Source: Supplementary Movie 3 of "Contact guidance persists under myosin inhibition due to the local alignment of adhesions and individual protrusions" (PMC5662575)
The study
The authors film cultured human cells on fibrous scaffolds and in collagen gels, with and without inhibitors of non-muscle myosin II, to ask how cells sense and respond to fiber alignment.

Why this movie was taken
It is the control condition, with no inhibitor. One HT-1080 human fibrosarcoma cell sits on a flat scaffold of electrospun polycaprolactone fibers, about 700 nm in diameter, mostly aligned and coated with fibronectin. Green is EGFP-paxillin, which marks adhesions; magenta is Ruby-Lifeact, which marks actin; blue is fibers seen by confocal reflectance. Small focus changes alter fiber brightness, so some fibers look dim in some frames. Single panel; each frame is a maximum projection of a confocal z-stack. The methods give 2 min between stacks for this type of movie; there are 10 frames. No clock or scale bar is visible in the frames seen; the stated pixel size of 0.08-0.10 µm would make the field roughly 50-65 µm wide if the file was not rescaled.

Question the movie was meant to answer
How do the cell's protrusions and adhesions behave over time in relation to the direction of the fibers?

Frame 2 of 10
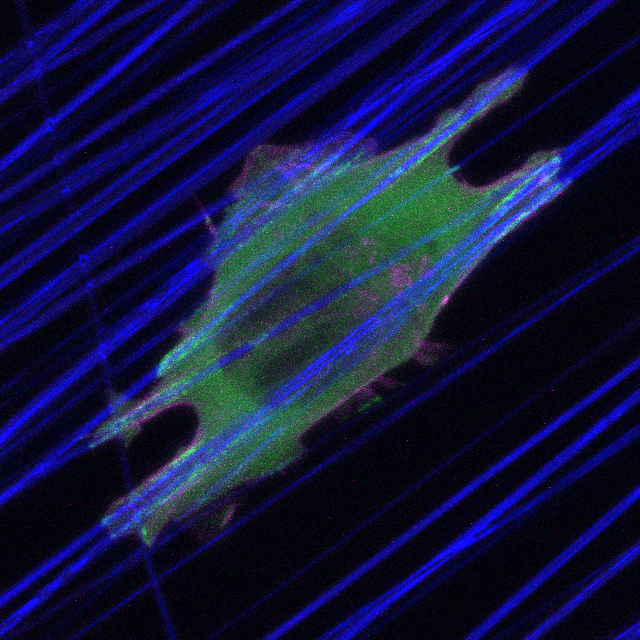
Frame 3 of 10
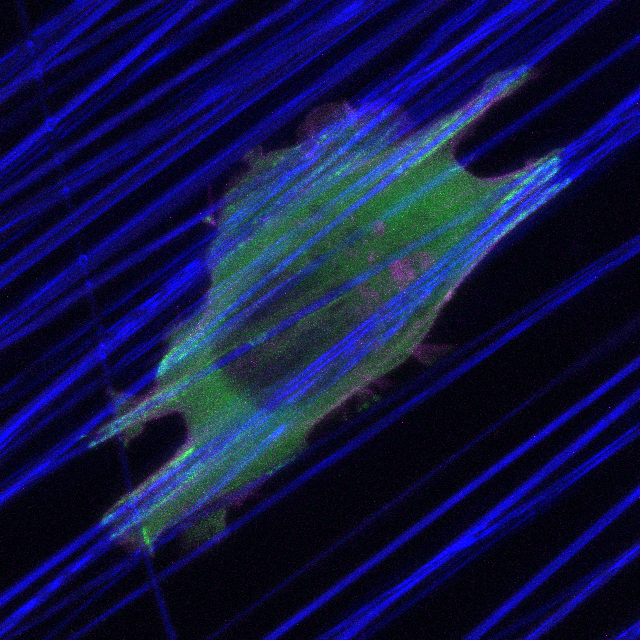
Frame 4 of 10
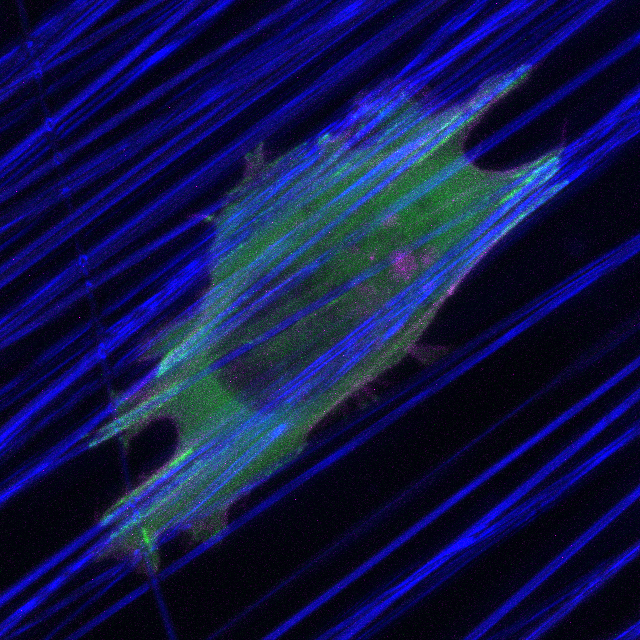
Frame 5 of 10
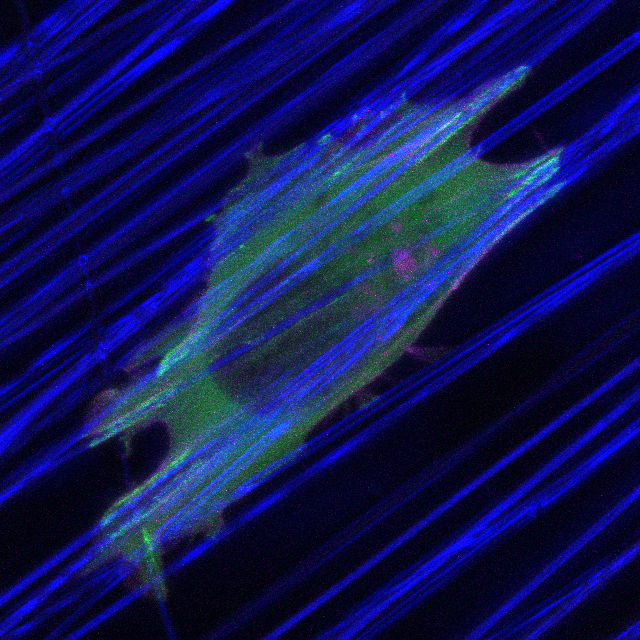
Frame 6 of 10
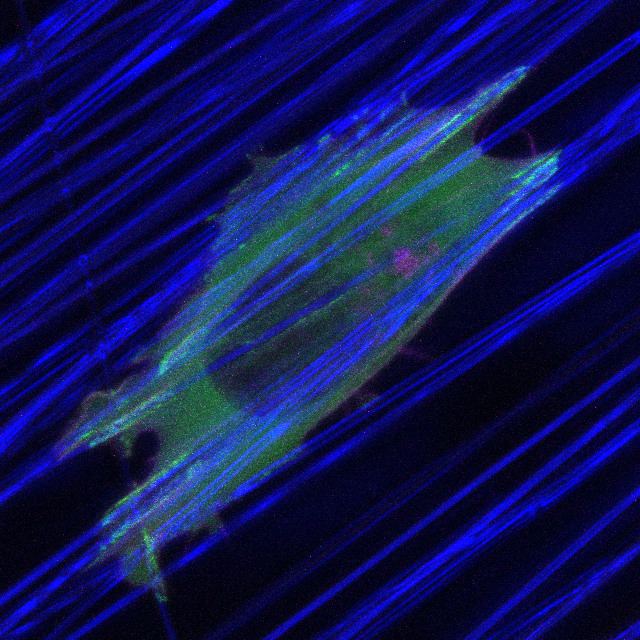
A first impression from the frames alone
Off-axis adhesion grows on a crossing fiber, then stops and holds although the fiber continues. Seen: a short paxillin streak appears on the crossing fiber in frame 2 and lengthens outward to about frame 5. Its tip then stays at nearly the same place to frame 10, while the loose lobe beside it withdraws and the fiber visibly continues beyond. Inference: the local fiber sets adhesion direction, overriding the cell's long axis, but something other than track length ends the growth. Candidates are membrane or actin supply, balance against tension in the main arms, or the fiber leaving the reachable plane. A strand that neither matures into an arm nor retracts for about 10 min is not explained by simple contact guidance.

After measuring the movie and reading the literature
A side branch anchors on a crossing fiber
In one cancer cell, one small side branch follows a stray crossing fiber for about 8 minutes, stops although the fiber continues, and slips back slightly while its outer adhesion brightens; the paper already shows this branch in a figure, and the cause of the stop is untested.

The tests that would settle why the branch stops (z-stacks, faster imaging, myosin perturbation, cutting the fiber) cannot be run on this file, so the cause is untested. What follows concerns one strand in one cell.

The cell lies along aligned fibers, and at its lower end one stray fiber crosses them steeply. The first reader is right that an adhesion grows along it and stops while the fiber continues. The paxillin tip moves from 26.5 to 85 px in frames 1-5, about 6 um in 8 min, then stays between 82 and 88 px. Drift is about 1 px.

Two details change the reading. First, the strand is not inert. From frame 5 its outer part brightens on the fiber, 49.6 to 69.8, while the cell-body signal fades. Summed across the strand, paxillin rises from frame 7 to 10 at 2 of 3 positions and falls at the innermost; some of the earlier rise is signal concentrating on the fiber. The tip creeps back about 0.6 um. Second, the tip advanced with a broad actin lobe, largest in frame 5 (1704 px against 596 in frame 10), within one frame of the furthest tip. The lobe then withdrew and the part on the fiber stayed.

Is stopping peculiar to this branch? No, but it is not a rule either. Of six lines on aligned arms, two advance and stop, two recede, and two on the lower-left main arm move outward later. Fiber reflectance shows no step beyond the tip, which argues against a dip, but height is unknown.

My reading, about 60%, is ordinary: a protrusive burst follows the fiber, ends, and leaves an adhesion. Tension is inferred. The tip gained 3 px after the lobe peaked, so order is unresolved. Published work on other substrates reports a similar order: adhesions elongate as the lamellipodium overruns them and mature when it stops. Edge-cycle work agrees in outline but did not link new adhesions to the retraction phase.

The authors saw this strand. Results and Fig. 2d present it as a secondary protrusion on an errant fiber with large, stable adhesions, lasting to the end. The 27 and 35 min panels show the tip in nearly the same place, though the caption says it progresses. Stationary protrusions are one of their classes. Only the tip trace and slip-back are added.

No other movie repeats it (0 of 3). In this one strand, guidance by the local fiber is supported; a puzzle beyond contact guidance is not.

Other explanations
1. Limited membrane or actin supply, or competition with other arms (about 15%; may coexist). For: the left arm's burst (frames 5-7) starts as this tip stops, and the main lower-left arm moves outward late. Against: one coincidence; the upper-right arm had stopped by frame 3.
2. Fiber leaves reach in z (about 10%). Untestable: only projections. Against: reflectance has no step beyond the tip; 2 of 6 aligned lines also arrest.
3. Physical block by the aligned bundle crossed near 65 px (about 5%). For: the tip stops about 20 px beyond it. Against: it passes it between frames 4 and 5.
4. Artefact (under 2%): drift about 1 px, fiber fixed; bleaching would dim paxillin. Blue reflectance rises over the movie, but the tip is measured in green and red.
About 8% is left for causes not listed.

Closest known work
NEAREST: PMC5662575 (source, opened): same strand, same guidance and stability. Left as new: only a tip-time trace of one strand, with arrest and about 0.6 um slip-back.
PMC4167701 (passages opened): filopodia shaft adhesions elongate when overrun by the lamellipodium and mature once it stops at their distal end. Similar order; differs in cells, flat substrate and gels, beta3-integrin.
PMC2535565 (passages opened): edge extension as a cycle of lamellipodium protrusion, new adhesion, lamellum advance. Differs in flat substrate and finer timing; it does not tie new adhesions to the retraction phase.
PMC7374753 (passages opened): perpendicular lateral protrusions between parallel suspended fibers; on crosshatch networks protrusions run mainly along fibers. Differs in bridging gaps without a crossing fiber.
PMC5809563 (passages opened): migration on nanofiber networks; nothing on this point in the passages.
PMC4714978 (search abstract only): myosin force halts actin polymerization at adhesions; possible mechanism, untested here.

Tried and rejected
Drift and repeated frames: drift about 1 px, no identical frames. Threshold dependence: plateau survives green thresholds 15-40; actin at threshold 40 is noisier but plateaus. Fiber dip: no dimming step; height untestable. Uniqueness of arrest: rejected by 2 of 6 aligned lines; generality of arrest also rejected, since 2 of 6 move outward late. Second streak on the same crossing fiber: first profile gave no usable tip (constant 85, next arm bright); row profiles and views show it spans the gap only after the cell filled it in frames 7-10, so it supports guidance but cannot test arrest. Movie 4's oblique bundle viewed, not measured. Not run, to keep the last calls for filing: lobe area against tip arrest on the other arms. Movies 6 and 7 not opened: collagen with membrane dye, no paxillin.

